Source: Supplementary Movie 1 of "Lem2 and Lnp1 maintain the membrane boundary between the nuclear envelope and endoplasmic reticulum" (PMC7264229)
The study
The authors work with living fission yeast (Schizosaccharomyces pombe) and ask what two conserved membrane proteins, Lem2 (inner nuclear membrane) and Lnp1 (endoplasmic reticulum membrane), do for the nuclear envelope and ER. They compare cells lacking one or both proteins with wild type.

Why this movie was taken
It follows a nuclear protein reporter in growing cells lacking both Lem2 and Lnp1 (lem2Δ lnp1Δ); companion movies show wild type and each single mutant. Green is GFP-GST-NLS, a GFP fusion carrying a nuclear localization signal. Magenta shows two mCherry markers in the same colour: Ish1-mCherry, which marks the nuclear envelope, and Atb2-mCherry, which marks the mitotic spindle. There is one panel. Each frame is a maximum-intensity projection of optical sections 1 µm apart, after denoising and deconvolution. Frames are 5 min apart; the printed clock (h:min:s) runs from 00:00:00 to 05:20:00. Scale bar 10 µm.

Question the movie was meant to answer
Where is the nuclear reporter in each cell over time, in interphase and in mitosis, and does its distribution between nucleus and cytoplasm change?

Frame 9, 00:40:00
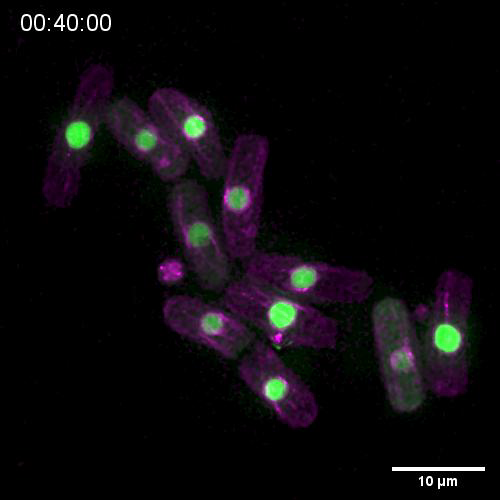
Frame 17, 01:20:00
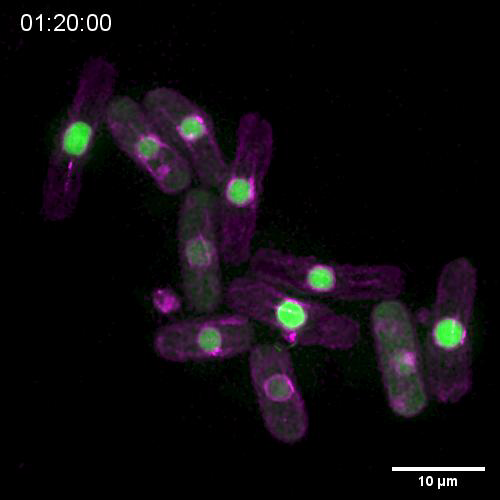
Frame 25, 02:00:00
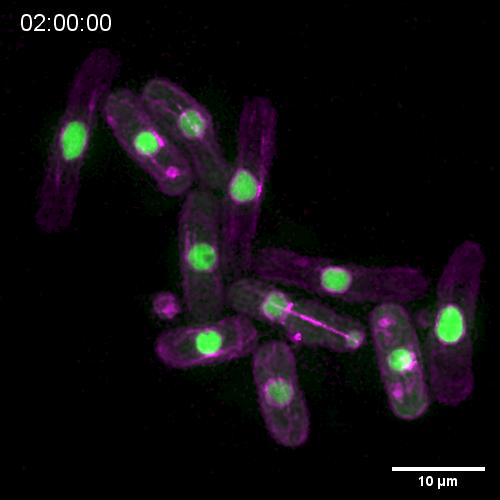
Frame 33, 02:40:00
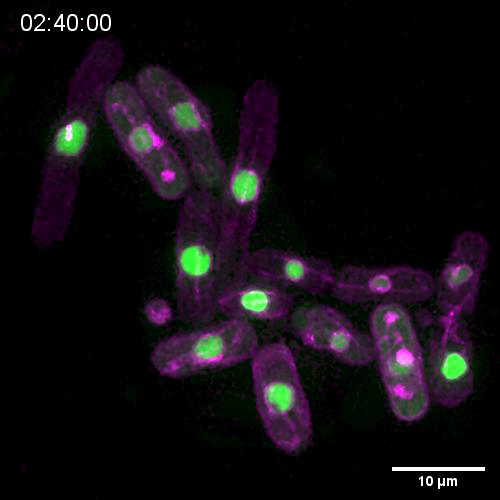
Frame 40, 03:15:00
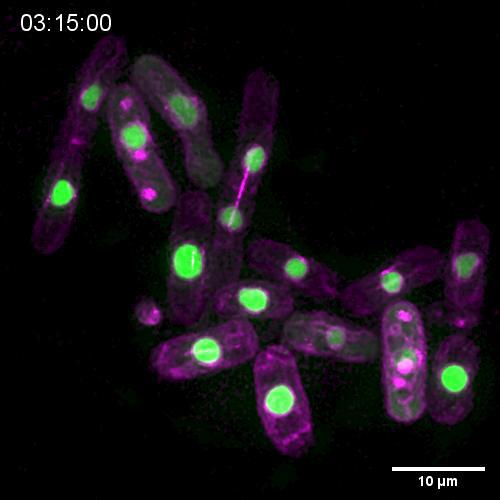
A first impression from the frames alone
Interphase nuclei empty and refill within about ten minutes without a spindle. Seen: the left-of-centre nucleus is well filled at 02:05, emptied into its cytoplasm at 02:10 (earlier note) and full at 02:15, with no elongating spindle. The top cell's nucleus is nearly empty at 04:40 and bright at 04:50. Known: GFP-GST-NLS accumulates by import and should escape slowly through pores. Inference: fast loss followed by recapture fits a transient breach that reseals, so a Lem2/Lnp1-independent repair route must exist. That route is the unexplained part. A brief loss of pore selectivity or of the Ran gradient would look the same.

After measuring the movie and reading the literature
Nuclei lose and quickly regain their reporter protein
In one movie of yeast lacking Lem2 and Lnp1, 8 of 12 followed nuclei abruptly lost a nuclear protein to the cytoplasm between divisions, and 5 of them showed an abrupt regain after an abrupt loss; it is real, but the source paper already reports it.

What cannot be tested comes first. The movie carries one nuclear reporter, an envelope marker and tubulin, every 5 min. It has no inert cytoplasmic protein, pore marker or repair factor, so neither a hole nor its repair can be seen.

What is seen: a healthy fission yeast nucleus holds NLS-tagged GFP all through interphase. Here, 8 of 12 followed nuclei lost more than a third of it in a single frame without a visible spindle, 18 times in all; four nuclei never did, and two with large membrane masses account for ten of the losses. In five nuclei an abrupt refill followed. The protein goes to the cytoplasm and returns: cytoplasmic signal rises in 16 of 18 losses and falls in 14 of 19 abrupt refills. The trend over all steps is weak (rho -0.19) and three nuclei have the opposite sign. An automatic version gave a weakly positive trend, but it failed on the known event.

All three named events are real, with corrections. The left-of-centre nucleus goes 160, 70, 218, but had been leaky for over an hour. The top cell stays low for half an hour; only its refill is quick. The central cell loses signal over 15 min. These are not one uniform ten-minute cycle.

WT and lnp1 deletion give no such drops; lem2 deletion gives two and cmp7 deletion one, all at anaphase or mitotic exit, matching the paper's own post-division dip for cmp7. Dips also occur in three clear interphase cells of the Apq12-overexpressing double mutant. That is one movie per strain.

A temporary opening of the envelope followed by re-import is the likeliest cause. The paper's electron micrographs mark gaps in the nuclear membrane of three cells, and nucleoporins are in place. Neither links a gap to a dip, and a pause in import or loss of pore selectivity would look the same.

The source paper states the result: transient interphase leaks at random times in each cell, cited to this movie, absent in controls, with quick recovery. Its Discussion and reviewers raise Cmp7-independent maintenance. Durations, counts and the Apq12 dips are what I add. That a repair route without Lem2 and Lnp1 'must' exist is not shown; closure may be passive. A 2026 preprint on an Alx1-Vid27 pathway after mitosis in a related yeast, with Vid27 a suppressor here, suggests a test. Real, and already in print.

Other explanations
1) Loss of pore selectivity or a pause in Ran-dependent import. For: would give the same nucleus-cytoplasm exchange, and slow losses fit it. Against: Nup120, Nup60 and Nup97 still mark the envelope in the double mutant (Supplementary Fig. 2), and refilling is fast; localisation does not test function. Inferred probability about 0.22.
2) Missed or aborted mitosis. For: mitotic leakage is strong and magenta bars cross some nuclei. Against: the left-of-centre cell never divides through frame 65 and a bar coincides with a full nucleus at frame 29. About 0.04.
3) Focus, denoising or display artefact. For: processed, clipped projection. Against: cytoplasm moves the opposite way in 16 of 18 losses, neighbours do not dip together, WT and lnp1 deletion give no hits. About 0.04.

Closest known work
Nearest: PMC7264229 (opened), the source: same movie, event and conclusion. Left as additional here: durations, the 8 of 12 count, the cytoplasm test, and interphase dips in the Apq12 movie; these are details, not a new phenomenon.
PMC12889549 (2026 preprint; passages opened): Alx1-Vid27, Cmp7- and ESCRT-independent envelope assembly after mitosis in S. japonicus. Vid27 is also a suppressor in the source paper (Fig. 5a). Differs: species, mitotic, not shown for these dips.
PMC11253665 (passages opened): same reporter leaks after lem2 and bqt4 loss; called rupture, scored as fractions of cells in the passages read.
PMC6478680 (passages opened): Lem2 and Lnp1 as barriers to membrane flow; no leak passages found.
PMC13169360 and PMC8657813 (abstracts only): mitotic Alx1 recruitment in S. pombe depends on ESCRT; transient interphase ruptures in mammalian cells. PMC5358359 could not be opened.

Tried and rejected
Automatic-axis cytoplasm test: went against exchange (rho +0.08 to +0.12), but its ROIs hit the nucleus in the known case, so it is not a valid negative; fixed-axis repeat in a check. Watershed cytoplasm mixed in neighbours. Apparent lem2 and cmp7 counterexamples are mitotic. Link between dips and a magenta bar over the nucleus: bars also occur in full nuclei, not pursued. Global bleaching or scaling: mean green rises over the movie, so it does not explain single-nucleus dips. No test of dip frequency between double mutant and Apq12 was made: one movie each.

